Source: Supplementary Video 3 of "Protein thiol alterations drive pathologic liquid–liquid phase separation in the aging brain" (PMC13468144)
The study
The authors map chemical modifications of protein cysteines in the ageing mouse brain and test, with purified proteins and in cells, whether these modifications affect biomolecular condensates. One protein studied is G3BP2, a key initiator of stress granule formation. Cse−/− cells lack cystathionine γ-lyase, an enzyme that makes hydrogen sulfide.

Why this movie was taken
To compare the mobility of G3BP2 inside stress granules of living cells by fluorescence recovery after photobleaching (FRAP). Mouse embryonic fibroblasts (MEFs) express GFP-tagged wild-type G3BP2; left, WT cell; right, Cse−/− cell. Per the methods, cells had 500 µM sodium arsenite for 15 min, then bleaching with 4 pulses at full laser power. Only GFP–G3BP2 is shown, apparently in a black-red-yellow-white intensity scale. White boxes mark one region per cell, presumably the bleached one (not stated). The printed clock runs from 0 to 50, read as seconds; the methods give 3 s between images. No scale bar.

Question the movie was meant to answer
After bleaching, does GFP–G3BP2 fluorescence return in the granules, how fast, and does this differ between WT and Cse−/− cells?

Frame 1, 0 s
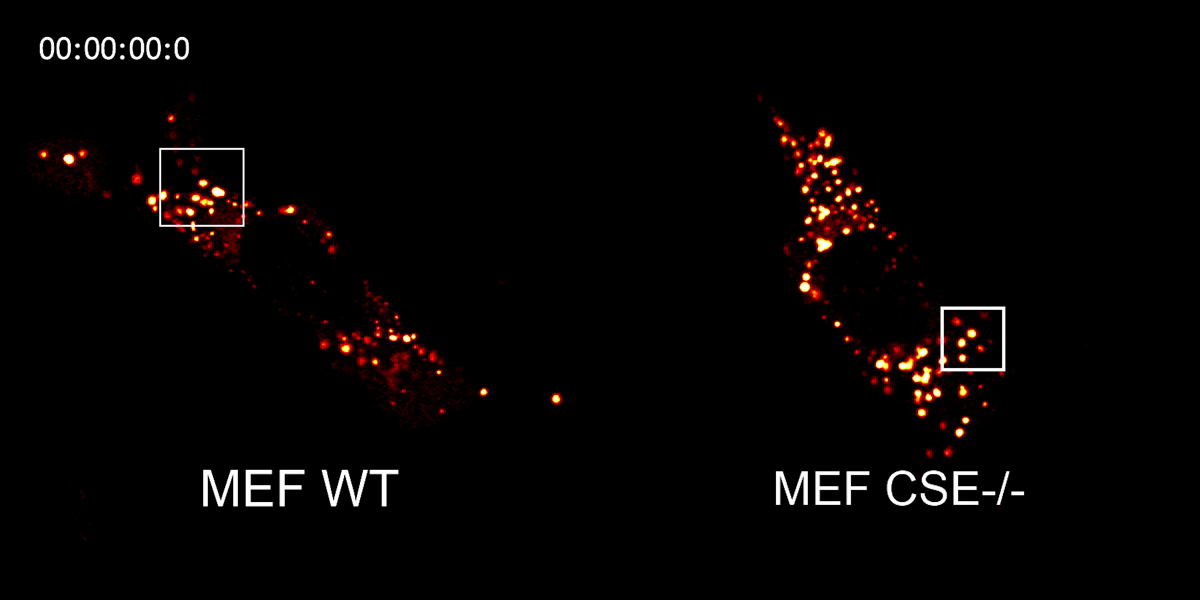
Both fibroblasts are under oxidative stress and have already gathered much of their GFP–G3BP2 into stress granules, seen as dozens of bright cytoplasmic puncta around a large, nearly signal-free oval that is probably the nucleus. Arsenite is known to trigger eIF2α phosphorylation, which stalls translation initiation; ribosomes run off, and the exposed mRNA is bound and crosslinked by G3BP dimers until protein and RNA condense together. G3BP molecules can exchange between granule and cytosol while the granule persists, but how fully they do so varies: in arsenite-treated HeLa cells, granules regained only about a third of their G3BP1–GFP signal after bleaching (PMC13331479).

FRAP tests that exchange: bleaching destroys GFP fluorescence but ideally leaves the protein in place, so any return requires unbleached G3BP2 to move in. Losing cystathionine γ-lyase should lower H2S and, probably, persulfidation of cysteines, which might alter how tightly G3BP2 is held.

The boxed granules still shine like their neighbours, so this appears to be the pre-bleach state. The Cse−/− cell carries more very bright granules, some touching or perhaps fusing, and the WT cell has fewer, with faint diffuse signal in places. With one cell each, this may simply reflect different GFP–G3BP2 expression, and it says nothing yet about mobility.

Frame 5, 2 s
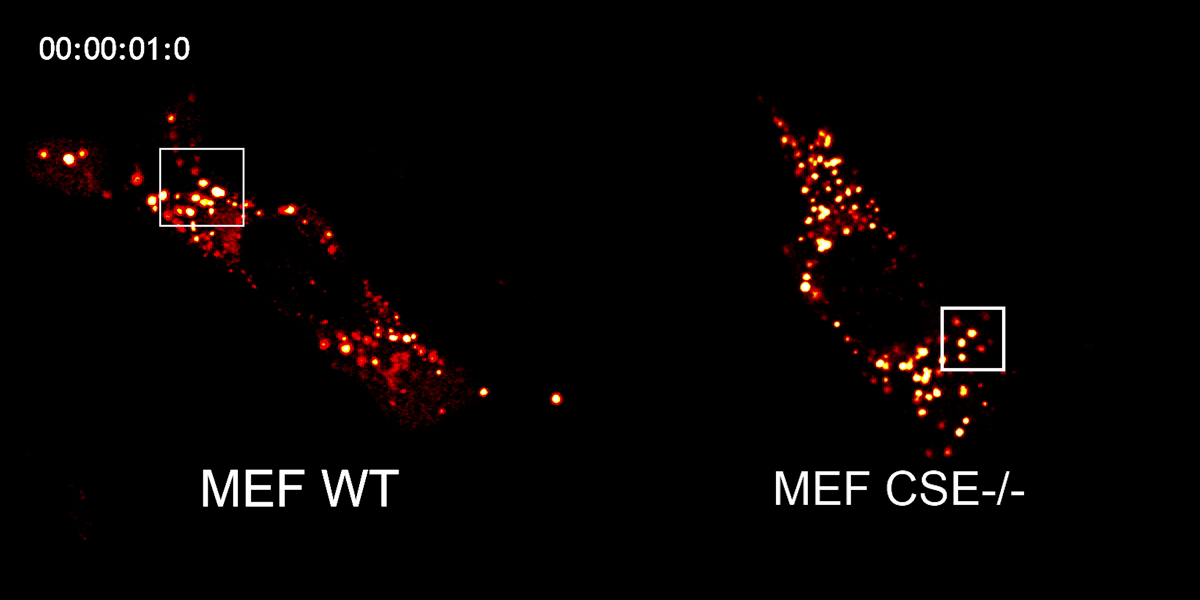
At the printed 1 s, neither cell's stress granules have visibly reorganised. The same granules hold their positions, and those in both boxes still shine, so bleaching has not yet happened and G3BP2 exchange remains untested.

The WT cytoplasm and its fainter granules look brighter, but this is probably a change in image scaling or detection rather than G3BP2 leaving granules. The rise appears at once across the whole cell, even in the faint specks outside it, and the bright granules do not dim in return. New synthesis could not add this much protein in about a second either.

The brighter image does show more clearly that the WT cell keeps a dilute cytoplasmic pool of GFP–G3BP2 between granules, while the probable nucleus stays nearly empty. That pool could supply unbleached molecules after the bleach. The Cse−/− cell shows little such haze, but its image did not brighten in the same way, so the soluble pools cannot be compared.

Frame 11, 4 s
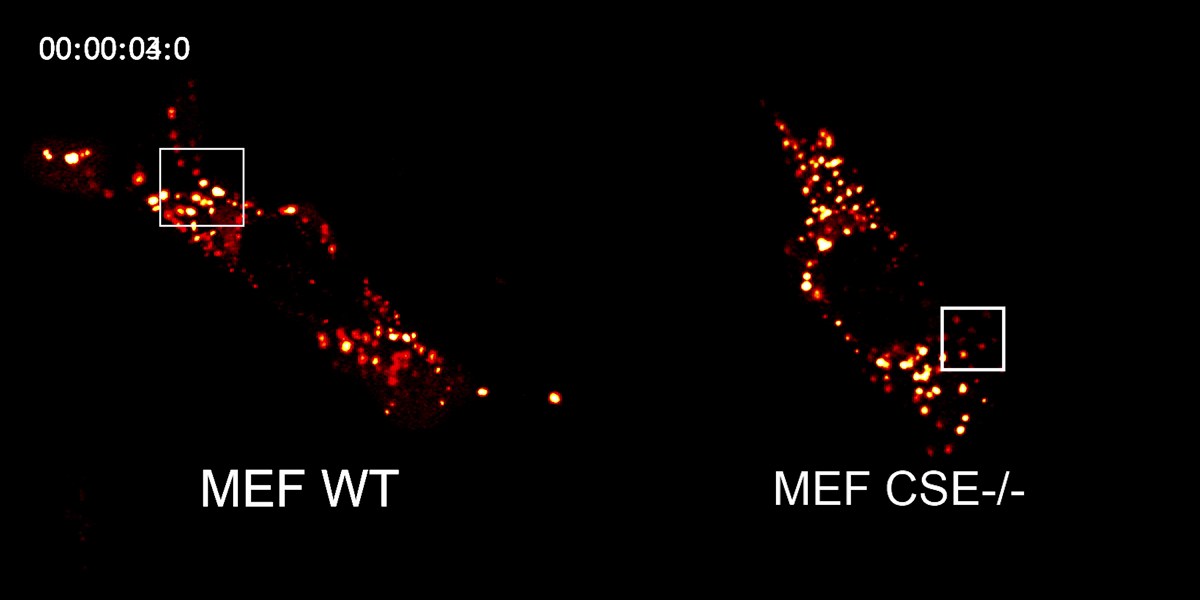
The FRAP test has now begun in the Cse−/− cell. The granules in its box lose most of their GFP–G3BP2 signal in one step, the two upper bright ones falling to under a tenth, while those just outside stay bright. Stress granules dissolving on their own would hardly vanish so abruptly within one patch, so this is almost certainly bleaching. Faint spots remain where the bright granules were, as expected if the condensates are still there, filled with G3BP2 whose GFP has gone dark.

The lowest of the three bright granules keeps more than half its signal, and two fainter boxed granules keep about half of theirs. They were probably bleached incompletely, though fast partial exchange before this image cannot be excluded. Printed clock digits overlap here, so the frame may blend two times and cannot serve as a clean recovery zero.

The WT granules in the box still shine, so that cell appears unbleached and its exchange remains untested. Its diffuse cytoplasmic signal is only slightly weaker than at 1 s and remains well above the first image. The earlier brightening has therefore lasted, as a one-time change in scaling or detection would, and gives no sign of G3BP2 leaving granules and returning.

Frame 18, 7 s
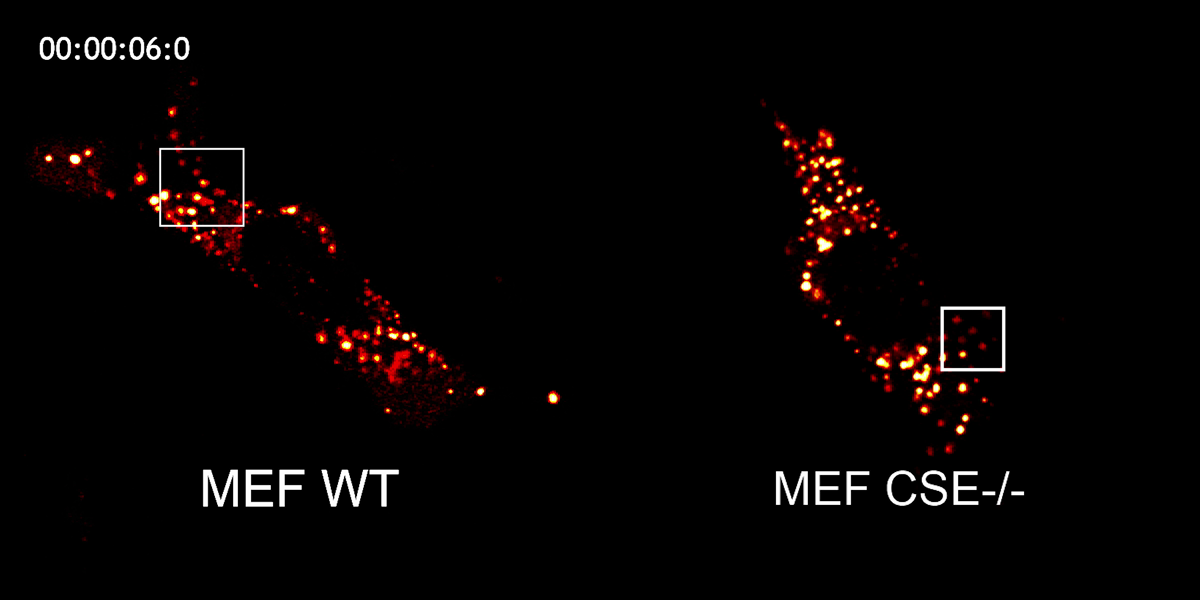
The WT cell has now been bleached too: by the printed 5 s, the largest bright granule in its box has lost about nine-tenths of its GFP–G3BP2 signal, and the granules just beside it have dimmed partly. Neighbours toward the box's other side stay bright, so dissolution across the region is unlikely, and the laser probably hit only part of the box. At the printed 6 s, the patch at the bleached granule's position has about doubled from its low point. Residual fluorescence would not grow, so this is probably the first unbleached G3BP2 entering, although GFP returning from a dark state could contribute.

In the Cse−/− cell, the bleached granules stay at their sites and regain only a few per cent of the lost signal in their first new image. That argues against near-instant exchange but does not show that G3BP2 is immobile.

The cells were bleached at different times and unevenly. Two boxed Cse−/− granules went almost fully dark against one large granule in WT, but the WT bleach removed at least as much fluorescence in total, including partial losses in about five neighbours. A smaller remaining fluorescent supply is therefore not an obvious handicap of the Cse−/− cell.

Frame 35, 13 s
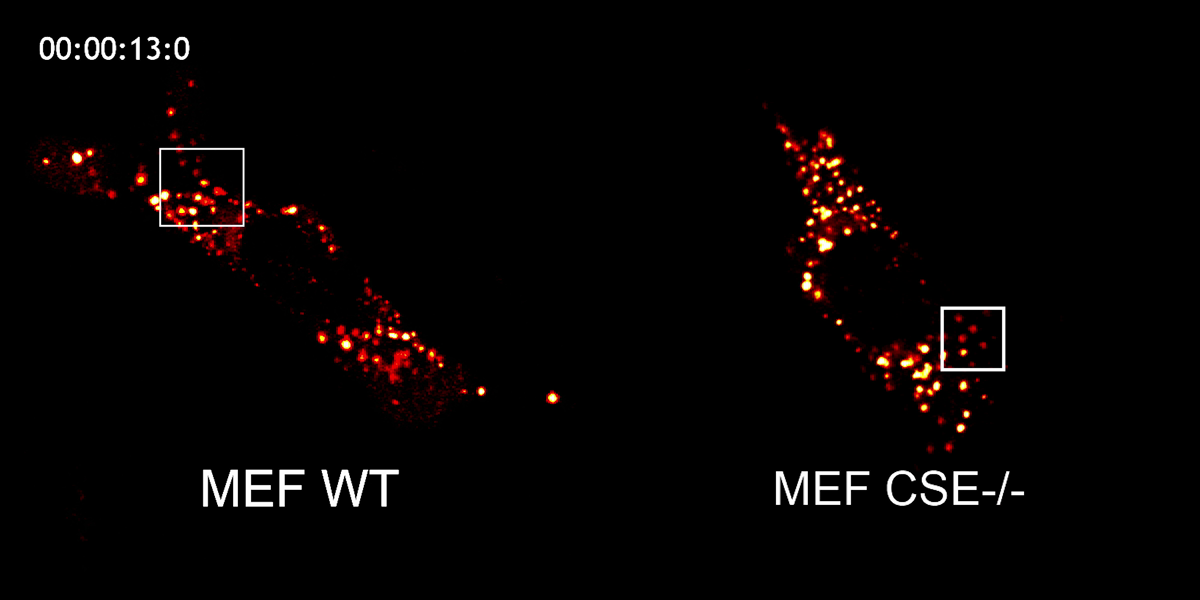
Unbleached GFP–G3BP2 now seems to be entering the bleached granules in both cells, slowly and only in part. In the WT cell, the patch where the largest boxed granule went dark regains roughly a quarter of its lost signal, which makes recovery more likely than simple residual fluorescence. In the Cse−/− cell, the two darkest boxed granules regain up to about a fifth of their loss, each at its original site. Signal returning to the same spots fits bleached and fluorescent G3BP2 swapping within lasting condensates, rather than new granules forming. Some GFP could also be reverting from a dark state, which would need no protein movement.

The bleached granules remain far below their original brightness about 7–10 s after bleaching, so G3BP2 is not exchanging freely; protein–RNA contacts probably slow its release. The gains are too similar, and the bleaches too unequal, to rank the genotypes. The WT image also renews about every 2 s of printed time and the Cse−/− image about every 4 s, so the two printed time courses may not be equivalent.

Most larger granules barely move. In the WT cell's lower end, however, one small punctum travels outward toward the thin process by nearly two of its diameters between 7 and 13 s, as transport along the cytoskeleton or cytoplasmic flow could produce. Others only flicker in and out, perhaps through focus.

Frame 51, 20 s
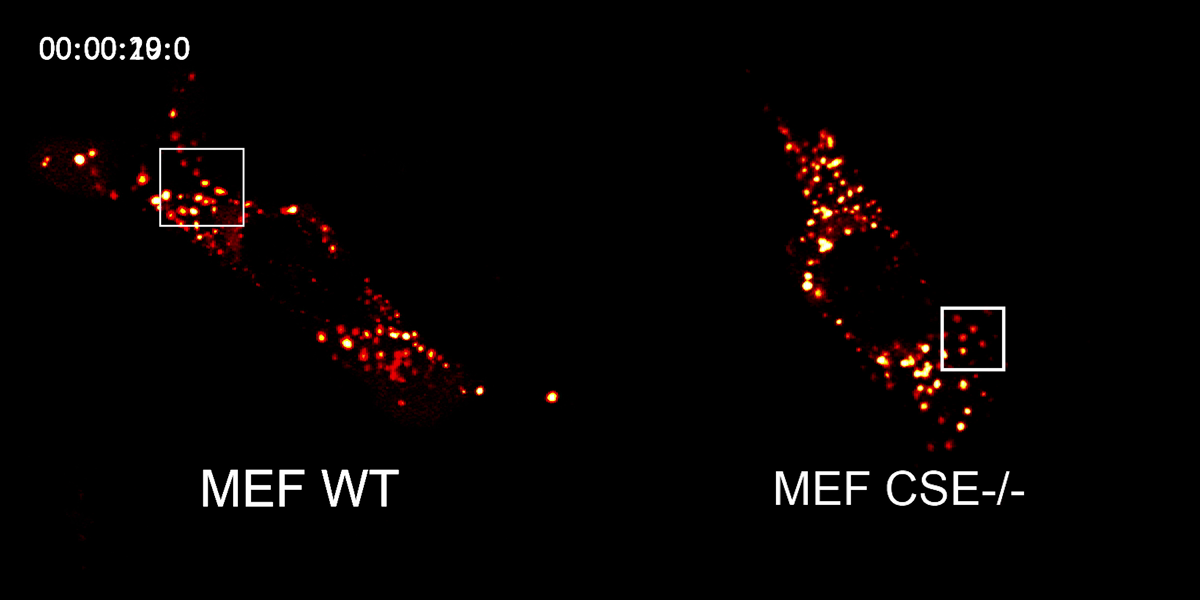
Unbleached GFP–G3BP2 is now clearly refilling the WT granule. The bleached patch in the box strengthens step by step into a compact, bright granule at its original site, regaining about half of its lost signal some 15 s after bleaching. Unbleached granules hold steady and the cytoplasmic haze does not rise, so a brighter image cannot explain the gain. The continued climb also makes residual signal unlikely and GFP dark-state reversal a weaker explanation. Fluorescent G3BP2 is probably arriving through the dilute cytoplasm as bleached molecules unbind from RNA and partner proteins and leave. Return is uneven even within this cell: an adjoining pair regains some signal, while other partly dimmed neighbours gain little or nothing.

In the Cse−/− cell, the two upper granules gain more modestly, about a quarter of their loss some 17 s after bleaching. The lowest, which kept more signal, stays ahead without gaining.

Return therefore looks further along in WT, perhaps because Cse−/− granules hold G3BP2 more tightly. However, only one WT granule was deeply bleached and the two images renew at different rates, so the difference cannot yet be assigned to genotype.

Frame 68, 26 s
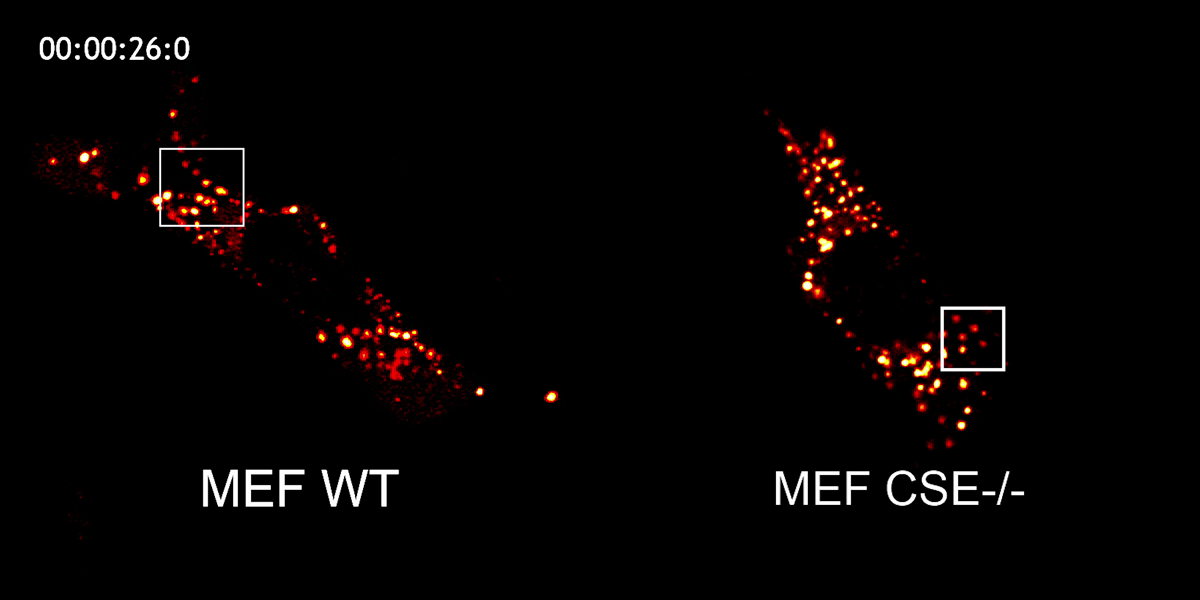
G3BP2 exchange now continues slowly rather than surging. In the WT cell, the bleached granule gains a little more signal and keeps its place, about 21 s after bleaching, while most of its neighbours stay nearly constant. In the Cse−/− cell, the two upper boxed granules gain only slightly over these 6 s and remain well below unbleached granules just outside the box.

A slowing return after a partial gain would fit two G3BP2 populations: one that unbinds readily and one held longer by RNA and partner proteins. The weaker Cse−/− return could mean a larger held fraction or slower unbinding of the whole pool. A single slow exchange process would also slow as it nears completion, and 6 s is too short to call a plateau.

Elsewhere, a bright granule and a smaller one in the WT cell's far process shift slightly toward the cell body. They may be carried by cytoplasmic flow or transport, or by movement of the process itself. Such movement differs from molecular exchange, because the bleached granules regain signal while staying nearly in place over this interval.

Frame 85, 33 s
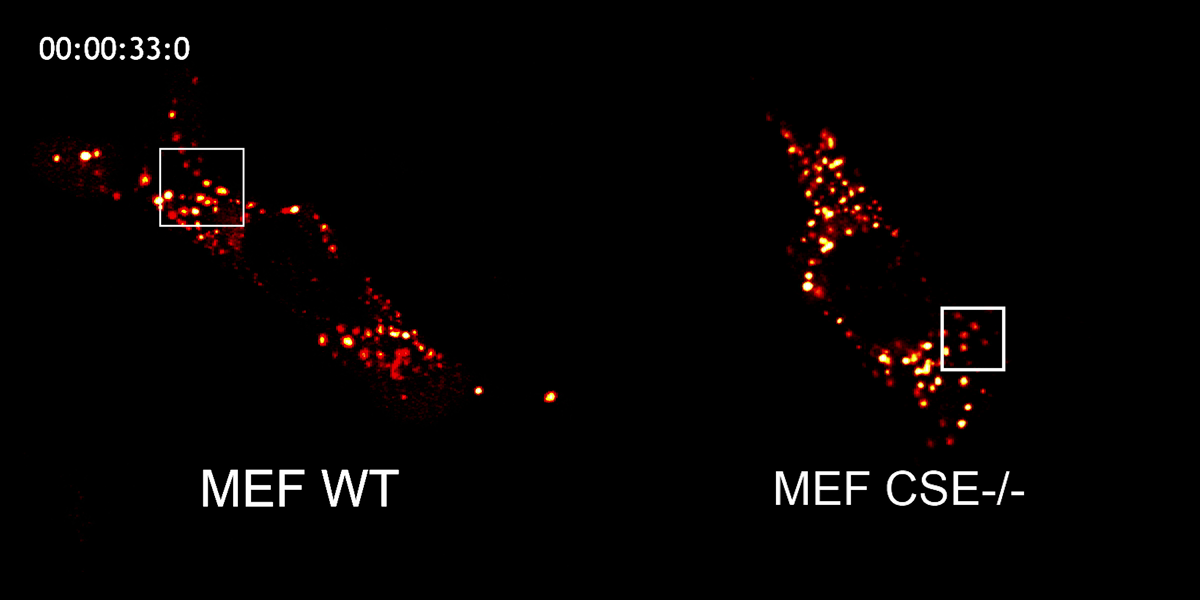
G3BP2 exchange shows little further gain in either cell over this interval. About 28 s after bleaching, the refilled WT granule holds roughly the brightness it had at 26 s, while the rest of that cell fades by about 5%, so a small net gain may be hidden. The two upper Cse−/− boxed granules reach their best level, about a third of the lost signal, near 30 s on the clock and then slip slightly, staying dim beside unbleached neighbours. A mobile fraction may have largely swapped while another is held longer by RNA and partner proteins, but slow exchange still under way could look the same, and the unequal bleaches still prevent assigning the difference to genotype.

The outer granules at both ends of the WT cell creep toward its centre, and those at the Cse−/− cell's tips do likewise. This suggests slight retraction of the stressed cells, rather than the local transport considered earlier for the WT process. An unbleached granule at the nuclear-side edge of the Cse−/− box also shifts slightly inward, which could inflate a whole-box measurement without any molecular exchange.

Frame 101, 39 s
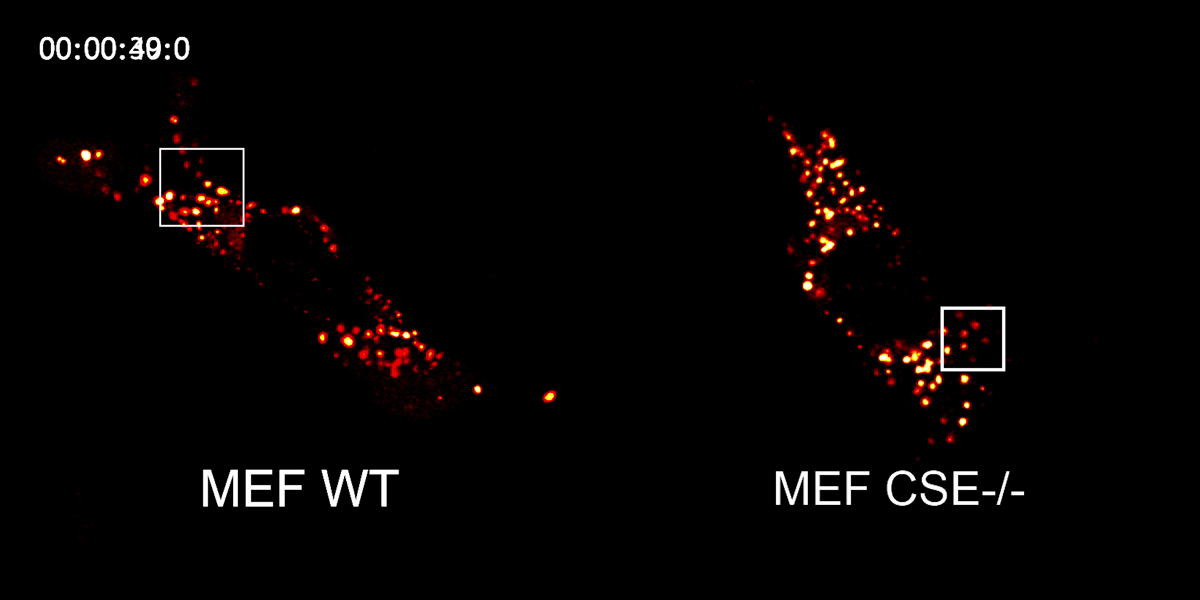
G3BP2 exchange continues slowly in the WT cell. About 34 s after bleaching, the refilled granule is roughly a tenth brighter than at 33 s on the clock, even though unbleached granules in the same cell fade slightly, so unbleached molecules are still arriving. This weakens the idea of a fixed plateau in WT and fits exchange with a slow component lasting tens of seconds, as when G3BP2 is released gradually from protein–RNA contacts.

In the Cse−/− cell, about 36 s after bleaching, the boxed granules show no gain and stay dim beside unbleached neighbours. Soluble proteins typically cross a few micrometres of cytoplasm within seconds, so a purely local shortage should have eased by now. That weakens one alternative explanation for the poor Cse−/− return. If most G3BP2 sits in granules, though, the whole soluble pool may be small, so genotype is still not established as the cause.

The outermost granules of the WT cell's processes keep creeping inward, consistent with slight retraction. One now looks paired, but the clock digits overlap, so two blended time points explain this better than granule fission.

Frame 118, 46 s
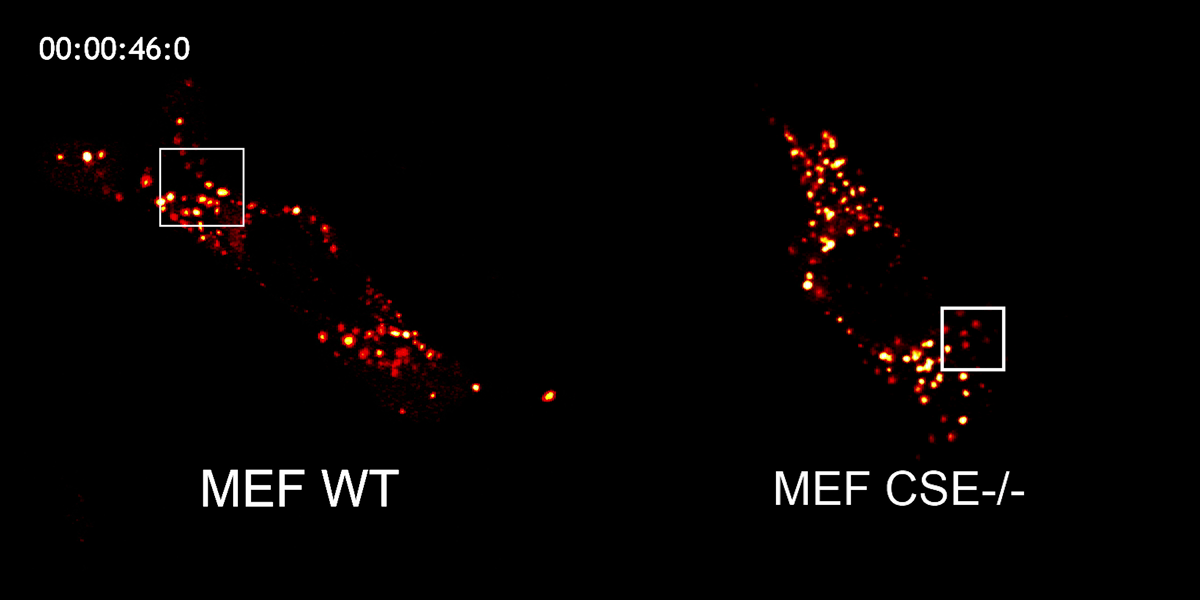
The two cells now diverge further. In WT, G3BP2 exchange still adds signal slowly: the refilled granule, about 41 s after bleaching, is again roughly a tenth brighter than at 39 s on the clock, against slowly fading neighbours. In the Cse−/− cell, about 43 s after bleaching, the boxed granules lose signal instead of gaining. The lowest, which had kept the most fluorescence, drops by almost half, and the upper two and a faint one dim with it, while bright granules just outside change little. Fluorescent G3BP2 leaving in exchange for bleached molecules could explain the lowest granule, but not the dimming of granules that were already dark. A shared cause is more likely, probably the thin cell margin leaving focus as it retracts, and it can hide any continuing return.

Some whole granules are mobile even though their contents turn over slowly. In the Cse−/− cell's lower process, one unbleached granule moves toward the cell body by more than its own diameter and closes on its neighbour, while the granules around it shift much less. That is hard to explain by retraction alone and suggests transport along the cytoskeleton or local flow. In the WT cell's thin lower end, two small puncta grow clearer and one shifts inward. They are probably drifting into focus, though growth by G3BP2 recruitment is possible.

